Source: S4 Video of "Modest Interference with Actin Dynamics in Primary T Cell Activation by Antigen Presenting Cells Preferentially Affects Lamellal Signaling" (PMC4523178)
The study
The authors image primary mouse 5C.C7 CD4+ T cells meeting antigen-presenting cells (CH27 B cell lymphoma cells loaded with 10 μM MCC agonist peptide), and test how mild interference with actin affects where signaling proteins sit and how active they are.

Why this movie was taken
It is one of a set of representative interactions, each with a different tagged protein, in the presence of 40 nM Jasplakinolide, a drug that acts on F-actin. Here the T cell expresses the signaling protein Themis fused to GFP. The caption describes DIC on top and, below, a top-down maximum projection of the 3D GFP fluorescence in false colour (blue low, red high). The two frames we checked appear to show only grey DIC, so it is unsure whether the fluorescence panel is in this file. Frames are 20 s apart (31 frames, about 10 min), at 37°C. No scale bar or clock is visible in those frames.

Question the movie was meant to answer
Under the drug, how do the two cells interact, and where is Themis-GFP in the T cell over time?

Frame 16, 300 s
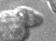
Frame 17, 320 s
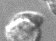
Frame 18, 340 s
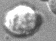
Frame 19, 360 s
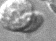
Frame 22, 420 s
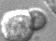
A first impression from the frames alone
The B cell may rock around the T cell with a rough two-minute rhythm. In the frames, the B cell swings toward the lower end of the contact around 300-320 s, again at 420-440 s, and again near 560 s. It returns toward the upper end around 360-380 s, 460-520 s and 600 s. The T cell's outer flank and the third cell move much less. The notes treat each swing as a separate event, but the order suggests repeated rocking. Inference: a cortical contractility oscillation in a rounded B cell, alternating traction across the synapse, or elastic recoil of an adhesive hinge after each displacement. Oscillating cortical tension is known in other rounded or weakly attached cells. With only about two to three cycles sampled every 20 s, irregular wandering remains quite possible.

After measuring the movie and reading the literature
B cell swings loosely; no proven rhythm
In one cell pair, after about three minutes of contact, the large B cell dropped beside the T cell and came back three times, but three swings are too few to tell a rhythm from wandering.

The tests the rhythm needs most, many couples, faster sampling, untreated or fixed couples and myosin inhibition, cannot be run on these files. What follows concerns one couple.

The movement is real: 3 of 3 reported swings are there. For the three minutes after coupling the B cell sits steadily beside the T cell, its bearing changing by only about 11°. From 300 s it drops, slides over the T cell until the outlines almost coincide, and is back above by 360 s. Two smaller dips follow at 420-440 s and 540-560 s, each with a return. The T cell moves about 1 px per frame after 380 s against 3.8 px for the B cell, so the whole field is not shifting. The third cell does shift near the last dip, and its tracking was crude, so a local flow is not excluded.

Whether this is a rhythm cannot be settled. In favour, the best-fitting period stays at 114-125 s whichever stretch is used, and the B position against a fixed reference beats random wandering for the whole stretch (p 0.007-0.07). Against, the bearing of B relative to the T cell itself does not, in 8 of 8 windows (p 0.10-0.34), and without the first event neither measure passes clearly (0.06-0.17). The first event differs in kind, an excursion over the T cell two to three times deeper. The test would miss half of true rhythms in the shorter stretch, so a failure to pass is weak evidence.

The pattern did not recur: 0 of 4 other couples measured has its best period near two minutes (187-373 s). They drift, roll one way or, in S3, wander back once slowly, and their step sizes in S1 and S3 are not far below this couple's. All were drug-treated, so the drug can be neither blamed nor cleared.

I favour irregular rolling of a loosely held B cell. The looseness is inferred; the paper's lower rate of tight coupling under the drug agrees with it but does not test it. Flow, T-cell traction and B-cell contractility are all untested as causes. B shape was not measured beyond a coarse radius.

The paper shows this couple in Fig 5C only to 3:00, before the swings; Fig 1 and S1 Fig do not plot APC position. The nearest opened work tracks CAR-T and target displacement, but there the T cell moves more and mostly early. What is left as new is a late, larger movement of the B cell in one couple, of modest interest.

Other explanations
(1) B-cell cortical contractility oscillation (about 0.05). For: period 114-125 s. Against: 2 intervals, 0 of 4 other couples. Untested: B shape change (only a coarse fitted radius, 13.5-16 px, was measured) and any actin or myosin in B. 
(2) Alternating T-cell push and pull (about 0.1). For: T cells push then pull after TCR contact (PMC3091878). Against: that is one sequence, not a cycle, and T centre moves about 1 px per frame after 380 s. T shape was not measured. 
(3) Local flow, thermal or stage disturbance (about 0.15). For: drifting specks, and the third-cell edge shifts about 4 px at 540 s, near the third dip. Against: T y s.d. is 0.75 px against 3.0 px for B. The third-cell edge measure was crude, no speck was tracked, and flow acting only on the taller B is not excluded. 
(4) Elastic recoil of a hinge (about 0.05). It could explain returns; by eye the contact seems to slide around T in frames 16-20, not measured. 
(5) Focus or display artefact alone: rejected; outlines move many pixels, though z tilt contributes in f17-19 and f27-28.

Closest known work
Nearest: PMC7817186 (opened, passages): centre-of-mass displacement of CAR-T and K562-CD19 target during synapse formation. Same: mechanical movement of a coupled pair. Differs: the T cell moves more (7.48 against 1.74 µm), mostly early; here B moves more, late. No period found in the passages read. 
PMC3091878 (opened): one push-then-pull sequence on a bead, about 45 s latency. 
PMC7049817 (opened): T-cell synapse symmetry breaking; no APC swinging in the passages read. 
PMC4709586 and PMC8982894 (abstract openings only): non-periodic actomyosin droplet deformation; periodic cortical waves in mouse blastomeres. 
Periodic cortical activity in lymphoblasts is a memory lead not found by search. 
What is left as new: late, larger movement of the APC than of the T cell, in 1 couple.

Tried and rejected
Whole-field shift or splice: no near-duplicate frames, T steadier than B. First T tracking in S1 and S3 lost the cell and was replaced by hand-seeded tracking, which still slips in a few S1 frames; hand positions give the same answer on period. Themis-GFP cannot be compared: this file holds only DIC (56 x 41 px). A check returned nothing and is not used. My earlier draft said B shape does not cycle, that random series 'often' fit as well, and that saturation was under 1%; the first was not measured, the second too strong, the third wrong, and all are corrected here.

